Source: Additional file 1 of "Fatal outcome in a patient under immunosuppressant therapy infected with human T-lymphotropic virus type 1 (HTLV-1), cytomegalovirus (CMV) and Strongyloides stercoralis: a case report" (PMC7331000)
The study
The authors describe a 66-year-old woman from Okinawa, Japan, positive for HTLV-1, who was given prednisolone, mycophenolate mofetil and tacrolimus for systemic lupus erythematosus. She was admitted with abdominal symptoms and later developed respiratory symptoms. Stool, sputum, gut tissue and lung washings were examined to find the cause.

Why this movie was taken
It records a sample of bronchoalveolar lavage fluid collected by bronchoscopy and viewed under a light microscope. The long, thin, curved body in the field is a larva that the paper identifies as the rhabditoid form of the parasitic nematode Strongyloides stercoralis. The paper mentions no stain or fluorescent marker for this sample; the image looks like plain transmitted light in a single round field of view. A related still figure is given as × 400 magnification; the movie's own magnification is not stated. There is no scale bar or clock, and the real frame interval is not stated. The file's caption gives no description, so the match rests on the text and the frames.

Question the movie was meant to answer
What is the state of the larva in the lavage fluid, and does its posture or position change over the recording?

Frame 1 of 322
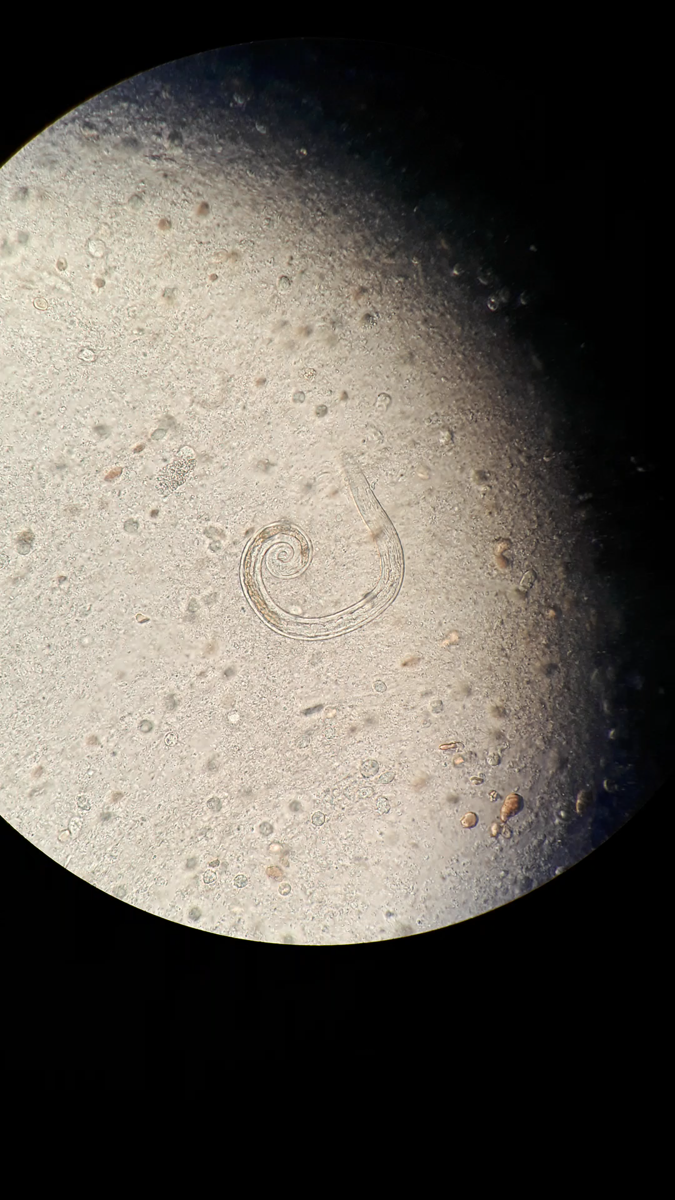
The system is a parasitic nematode larva, identified in the paper as rhabditoid *Strongyloides stercoralis*, lying in fluid washed from a patient's lung. Nematodes bend by contracting longitudinal muscles on the dorsal or ventral side against pressurised body fluid held in by an elastic cuticle; alternating the two sides normally makes travelling waves. In other work, the larvae found in lung washings are mostly filariform, while rhabditoid larvae are mainly found in the gut and stool (PMC11784425). HTLV-1 infection and steroids are both known to favour hyperinfection (PMC5959311), in which the worm multiplies greatly within its usual circuit of gut, vessels and lung (PMC13326908). A larva here fits that picture, but since the lung is part of the normal circuit, it does not by itself show spread to other organs. The recording asks whether this larva is alive and moving.

At the start the larva is strongly curved to one side, with its fine, tapering end, probably the tail, wound into a tight spiral and the blunter end, probably the head, extended. The body wall looks smooth and unbroken, and granular material, probably intestine, runs along the inside, so the larva appears structurally intact. The coil could reflect active one-sided contraction or a resting or dying posture; one frame cannot tell. Scattered round cells around it are probably host leukocytes or macrophages, but without stain they cannot be typed.

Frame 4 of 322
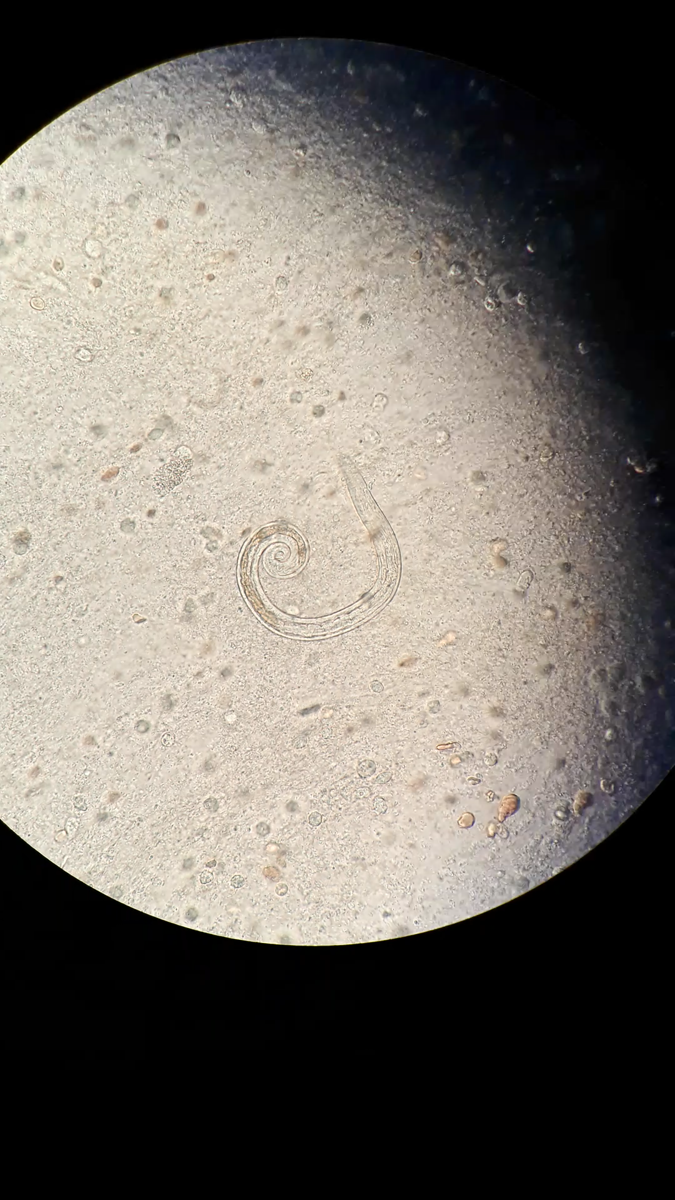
The larva holds its posture over these four frames: the spiral of its fine end, the broad bend of the mid-body and the extended blunt end all keep the same curvature. The small shift of the worm is shared by the surrounding host cells, so the whole view or slide moved and the larva did not crawl. The brightening of the field edge comes from changing illumination, not from the sample.

No bending wave passes along the body, so the muscles on the two sides are not visibly alternating. The interval is unknown and probably very short, perhaps a fraction of a second, so this stillness cannot separate a living larva that is pausing or holding a sustained one-sided contraction from one that is paralysed or dead. The body outline stays smooth and unbroken, which argues against advanced breakdown but does not show that the larva is alive.

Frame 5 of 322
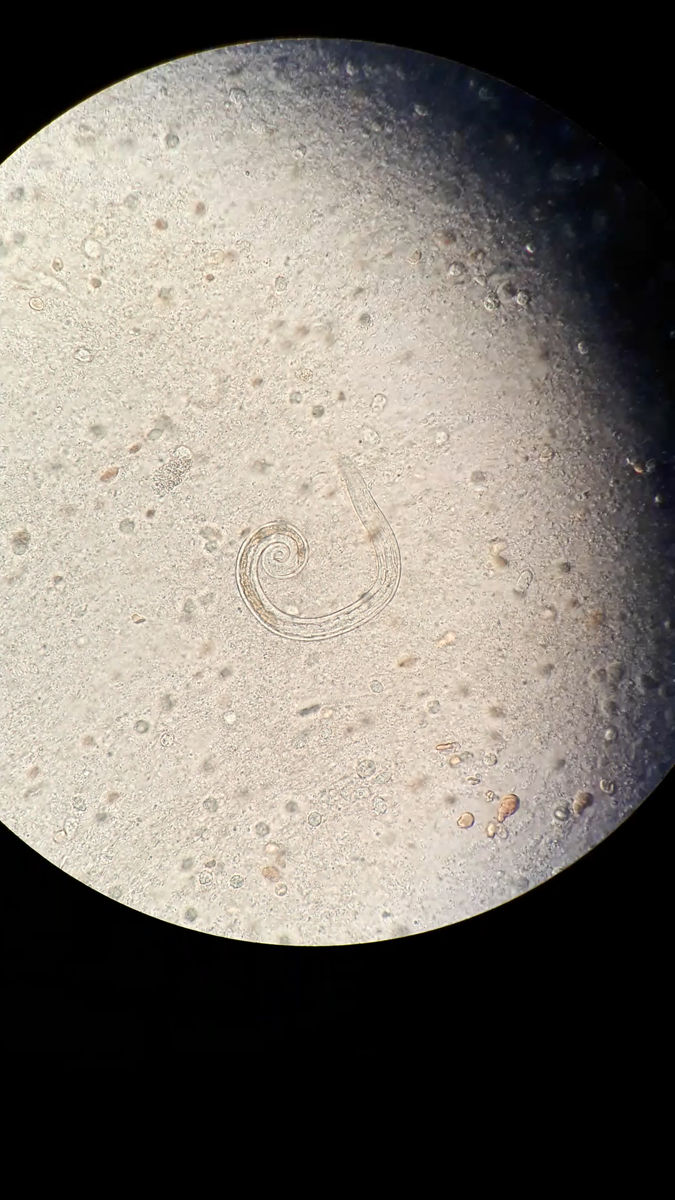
The larva keeps the same posture across this single frame step: the tight spiral of its fine end, the wide mid-body bend and the extended blunt end all overlie their earlier positions relative to the neighbouring host cells. No muscle contraction or relaxation large enough to change its curvature is visible. One frame is probably too brief to reveal a slow bend, so this adds almost nothing on whether the larva is alive, pausing or paralysed.

The host cells toward the shaded side also keep their arrangement, so there is no sign of the larva stirring the fluid or of cells migrating; the difference there is a shift in illumination. Fine granular material fills the fluid between the cells and is probably a mix of mucus, protein and cell debris. Bacteria, which in other hyperinfection cases can accompany migrating larvae, cannot be recognised or excluded here.

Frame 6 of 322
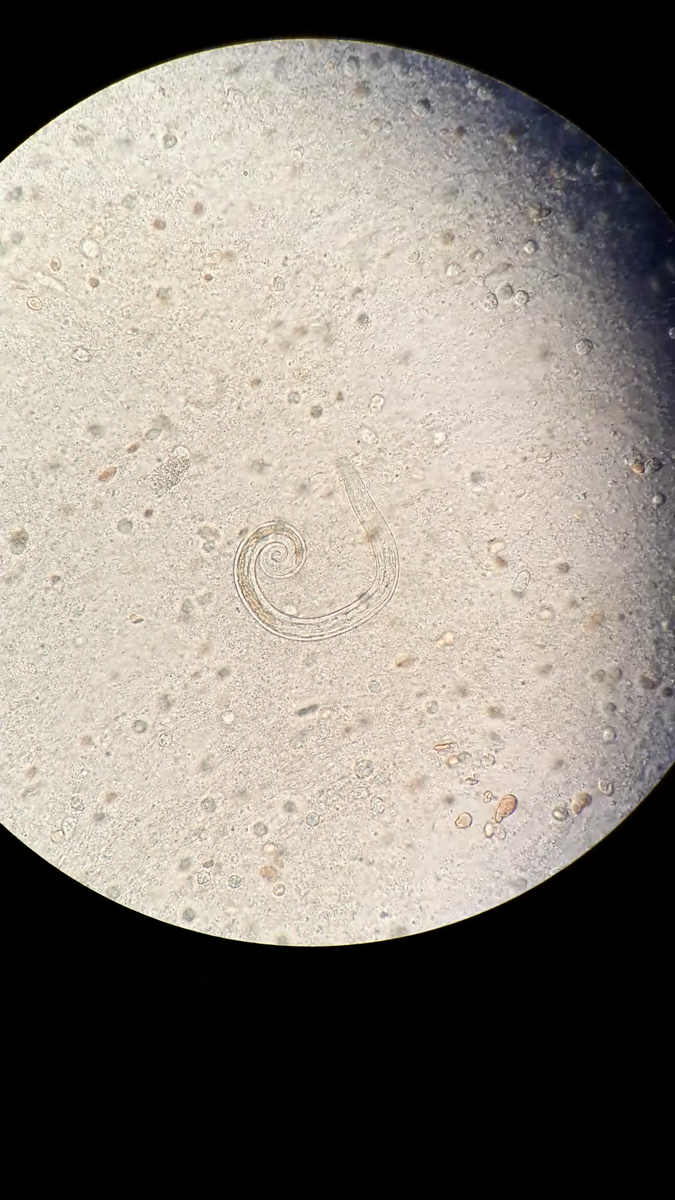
The larva still shows no muscle activity that changes its shape: the spiral of its fine end, the mid-body bend and the extended blunt end keep the same curvature. Its very slight displacement is shared by the neighbouring host cells, so it did not propel itself. This single step still cannot separate a pause or a held contraction from paralysis or death.

More of the lavage sample can now be read because the shadow has drawn back, exposing host cells that were already there rather than newly arrived. Several are round with a distinct edge and granular interior, including a small group ahead of the larva's blunt end; they are probably macrophages or granulocytes, though eosinophils cannot be identified without stain. These cells keep their spacing and none is attached to the larva's cuticle in this view, so there is no visible sign of a cellular attack on it here.

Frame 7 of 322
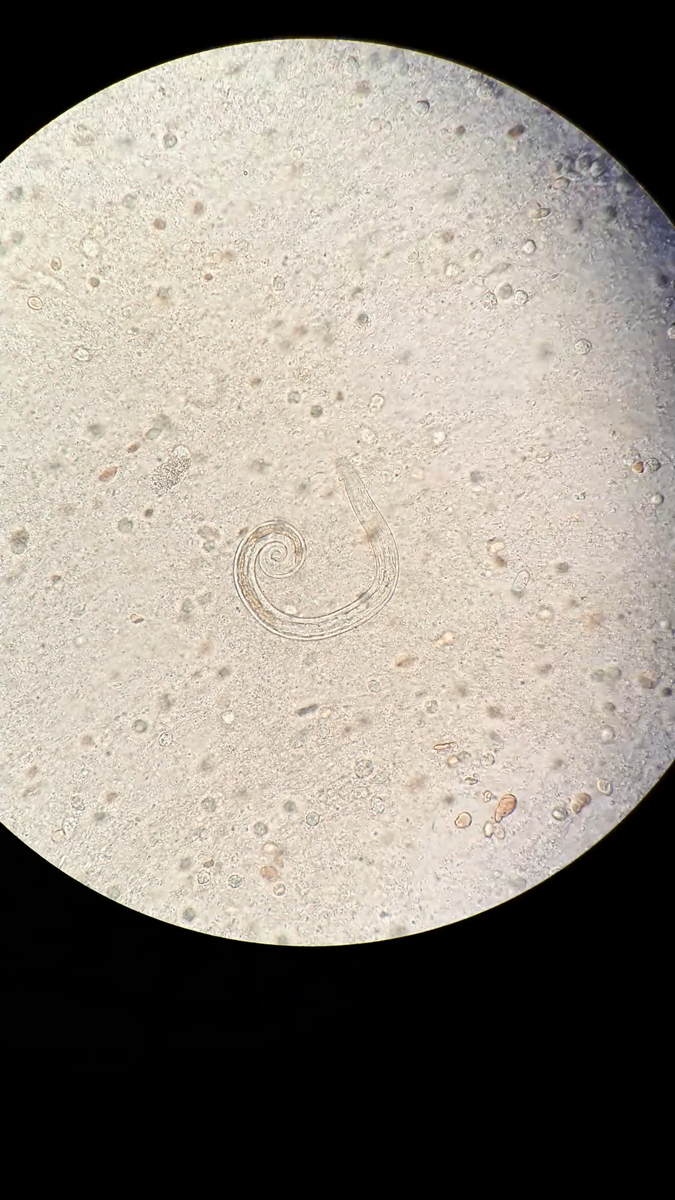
The larva again shows no change of shape: the coiled fine end, the mid-body bend and the extended blunt end keep their curvature and their places among the neighbouring host cells. No contraction passes along the body wall over this step, which is still too short to separate a resting larva from a paralysed or dead one.

The host cells also stay put. The group of three ahead of the blunt end keeps its spacing, as expected if neither the larva nor a current is stirring the fluid. A loose cluster of cells near the field edge can now be made out because the shadow has retreated further; these cells did not migrate in. They are probably more inflammatory or airway cells recovered by the lavage. A few denser, naturally tinted bodies among them could be pigment-laden macrophages, altered red cells or debris, but without stain they are not evidence of bleeding.

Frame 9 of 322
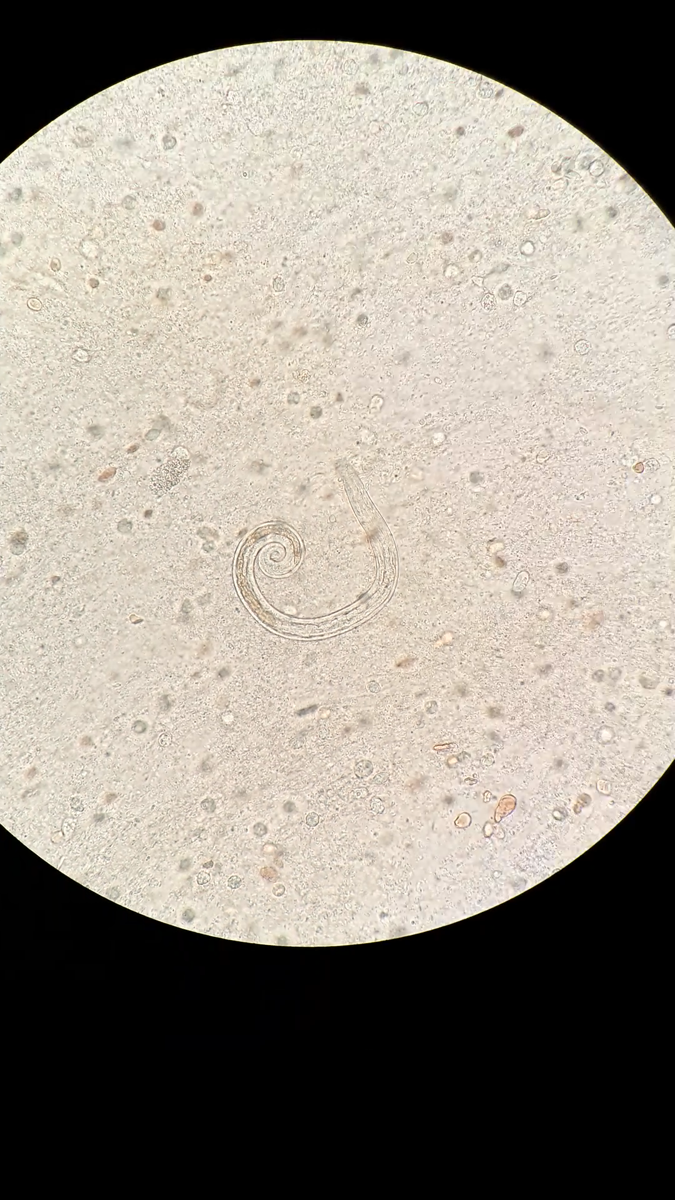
The larva still holds its posture. Its tail-like coil has neither tightened nor loosened, its mid-body bend is unchanged, and its blunt end has not swung among the neighbouring cells. Its body-wall muscles therefore produce no visible change in bending, although a steady one-sided contraction would look the same as paralysis over so few frames.

The granular, faintly tinted material inside the body, probably gut contents and intestinal granules, is densest through the coiled side, while the stretch behind the blunt end is clearer. This weakly supports reading the blunt end as the head, because the pharynx is usually clearer than the intestine, but no mouth or pharyngeal bulb can be resolved. That material does not visibly shift, so no gut movement can be detected either.

The host cells keep their arrangement. With the shadow now almost gone, the cluster near the edge appears as several separate rounded cells, still in the same places rather than freshly recruited.

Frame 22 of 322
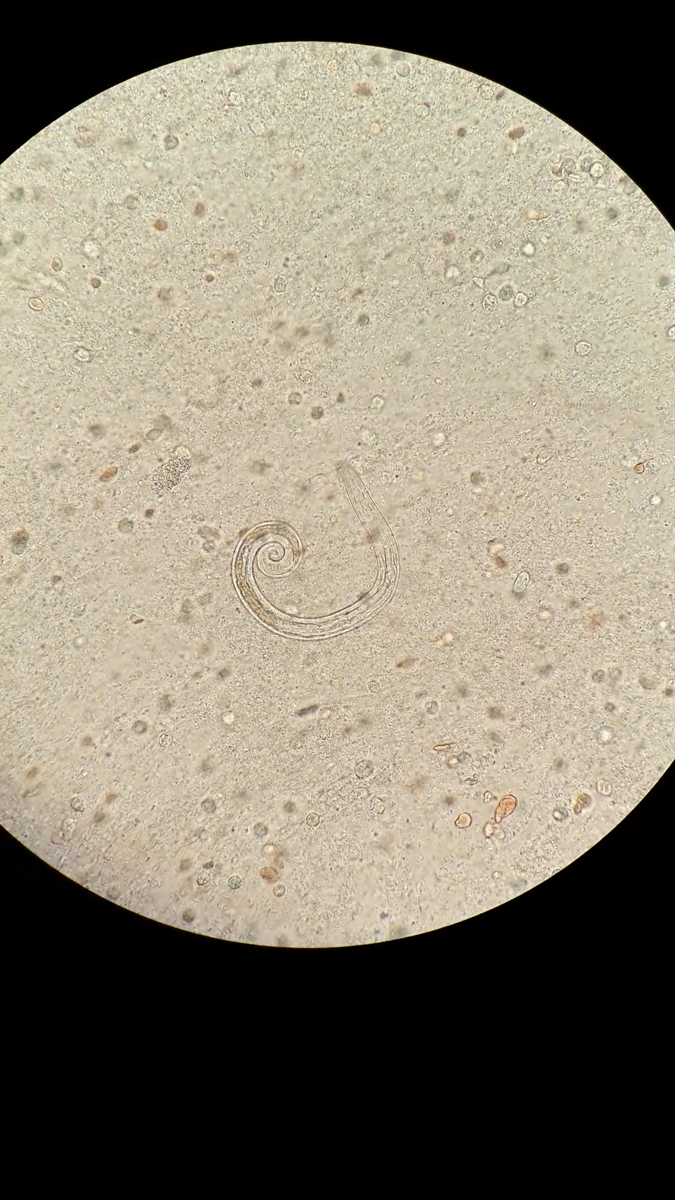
The larva makes no bend that can be seen from one frame to the next over these thirteen frames: the tail-like spiral, mid-body bend and blunt end keep essentially the same curvature, no bending wave passes and the intestinal granules do not visibly stream. Against the still host cells, however, the coil creeps away from the blunt half by about a tenth of a body width, so the hook is opening very slightly. Slow loss of one-sided muscle tone is one explanation; passive recoil of the cuticle or settling of the body in the fluid would look the same. The creep therefore does not yet prove that the larva is alive, but active swimming during this stretch is unlikely.

Host cells keep their arrangement. A body packed with coarse granules beside the coiled half stands out more sharply, probably through a small focus change rather than new granule formation; it could be a laden macrophage, a degenerating cell or a clump of debris, and it shows no movement toward the larva.

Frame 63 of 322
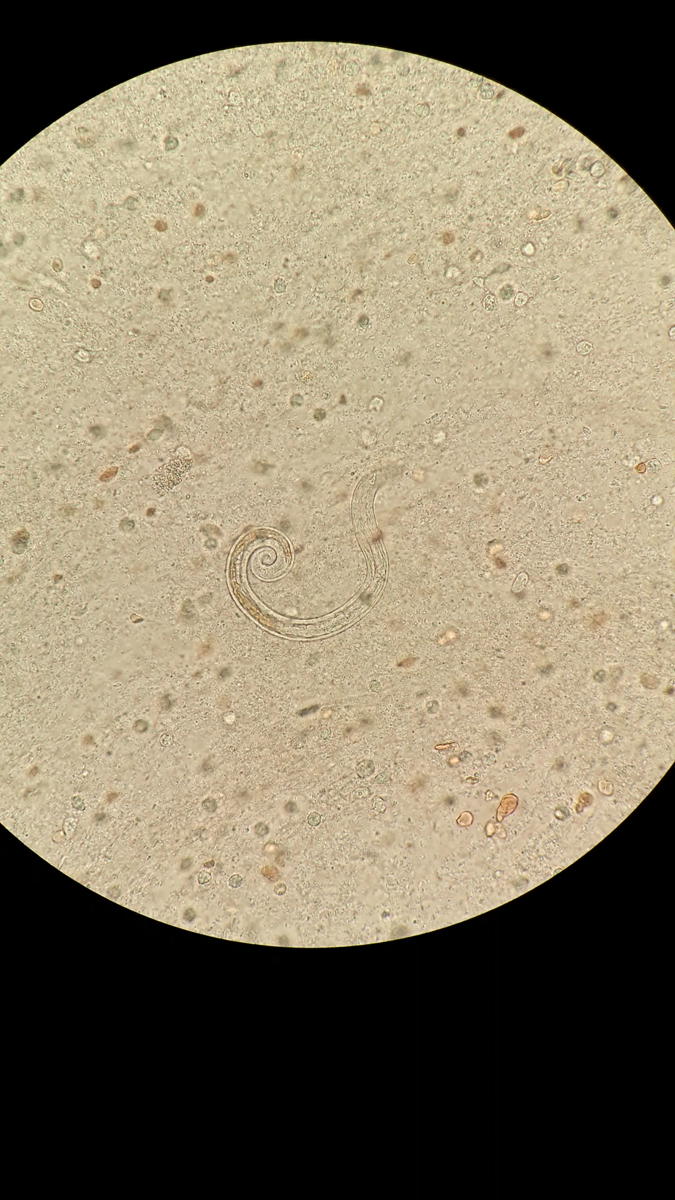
The larva is alive: after holding still for most of this interval, it swings its blunt, probably anterior end outward, away from the coil. The front part reverses its bend while the rest of the body keeps its broad curve, turning the hook into an S-shape. Surrounding host cells barely move, so a fluid current or slide shift cannot explain it. Muscle on the outer side of this front region is probably shortening while the inner side relaxes, bending it against the pressurised body fluid. The swing begins only near the end of the interval, so the earlier stillness was a pause, not death or complete paralysis.

The tail-like spiral stays tightly wound but shifts slightly away from the blunt end relative to nearby cells, probably a mechanical reaction to the front bending. Control is therefore regional: the front moves while the rear holds its curl. This could be a searching head movement or the start of a travelling wave, but no wave has yet passed backward and the larva has not crawled.

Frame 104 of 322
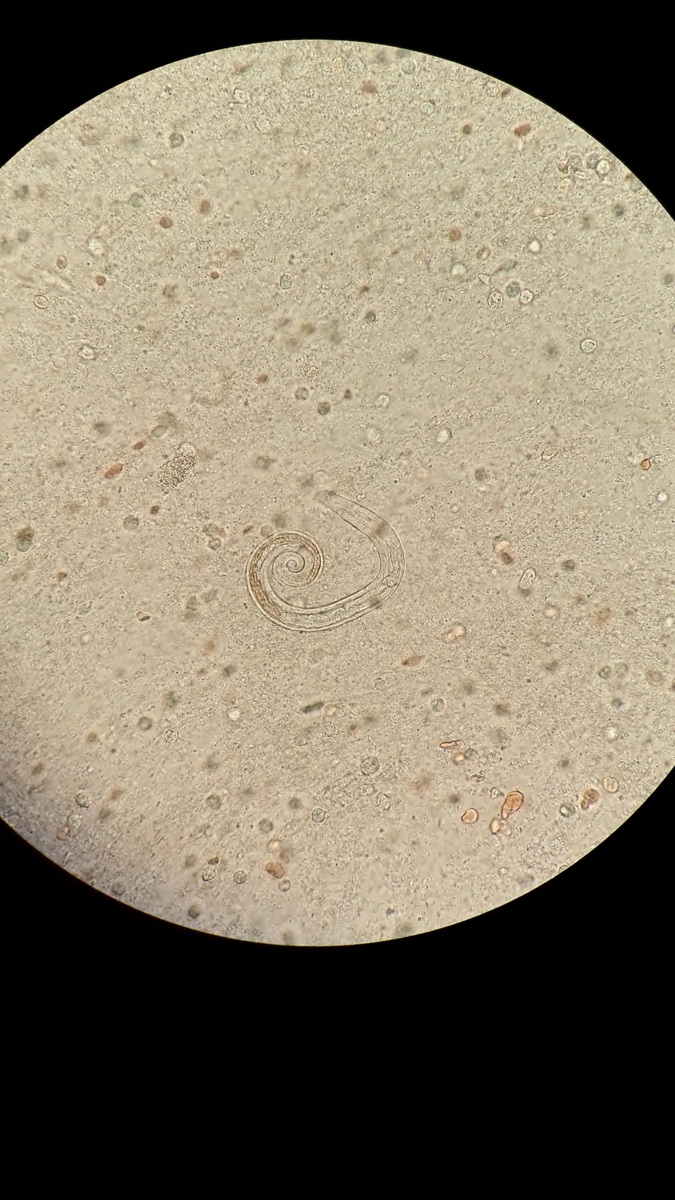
The larva reverses its head swing. It first bends its front further outward, to about frame 70, and the coil is thrust about half a body width further from the front. It then straightens and, from about frame 84, sweeps the front inward until it points back over the coil, with a tight bend between the front and mid-body. The front curls further inward than its starting hook, so recoil alone cannot explain it; inner-side muscle has probably shortened while the outer side relaxed. With the earlier outward bend, this suggests that muscles on both sides of the front work.

The tail-like coil is drawn toward the front by more than a body width during this sweep and opens by roughly a tenth in diameter, while the mid-body arch flattens. The rear is therefore not locked; its muscles may be easing, or force from the front may be loosening it. The outward bend fades without clearly travelling backward, so the movement resembles head searching or flexing in place more than propulsion.

As the rounded blunt tip comes into focus, a narrow tube can be followed from it to a small rounded body inside the larva, roughly three-tenths of the way along. These are probably the pharynx and its end bulb, which supports this end being the head. A small dark body over the front region keeps its place among the host cells as the larva moves, so it probably lies at another depth and is not attached to the cuticle.

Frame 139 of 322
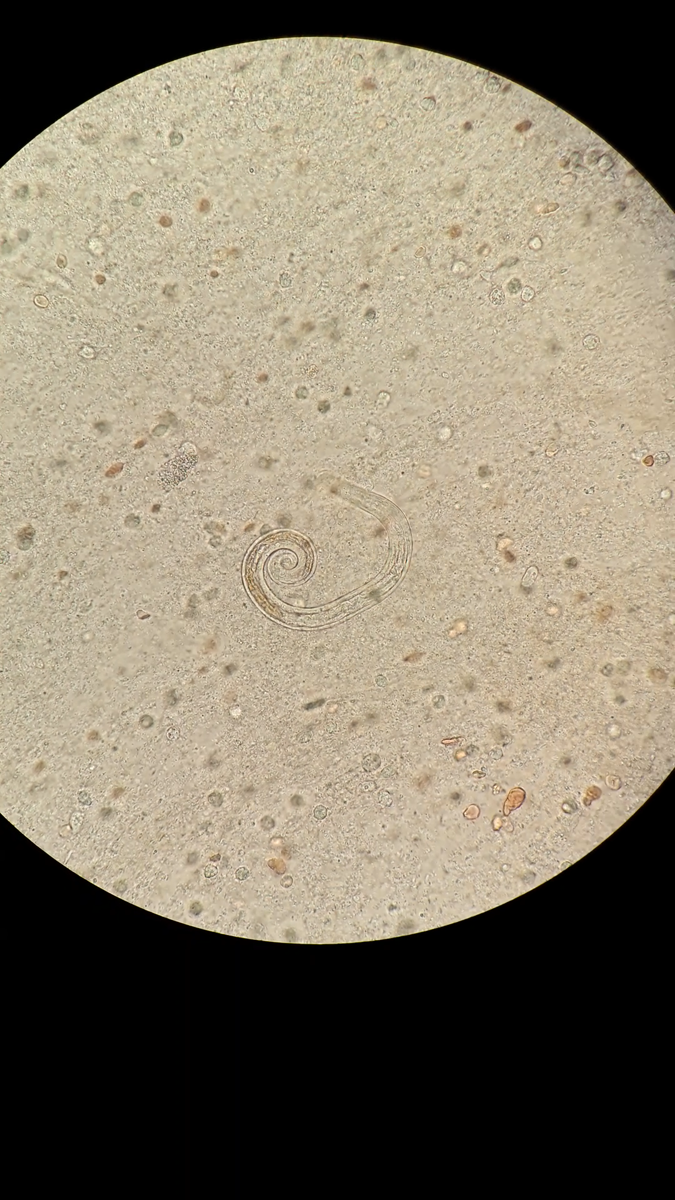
The larva nods its front end while the tight bend behind it opens. The blunt tip first flicks outward again, briefly giving the front a shallow S-shape, then dips back toward the coil and, from about ten frames before the end, starts to open outward once more. Each excursion is only about one body width, much smaller than the earlier head swing, but the reversals show the muscles of the front still adjusting. Meanwhile the sharp bend between front and mid-body opens into a broader arch and curvature increases nearer the blunt end. Inner-side muscle is probably relaxing at the old bend and shortening closer to the tip; whether one bend moved forward or a new one formed is unclear, and neither amounts to a wave along the whole body.

The tail-like spiral keeps its loosened width, with no clear further unwinding, and shifts about a third of a body width away from the front, probably pushed by the widening arch. The surrounding host cells keep their places, so the larva is changing shape by itself, with no clear crawling.

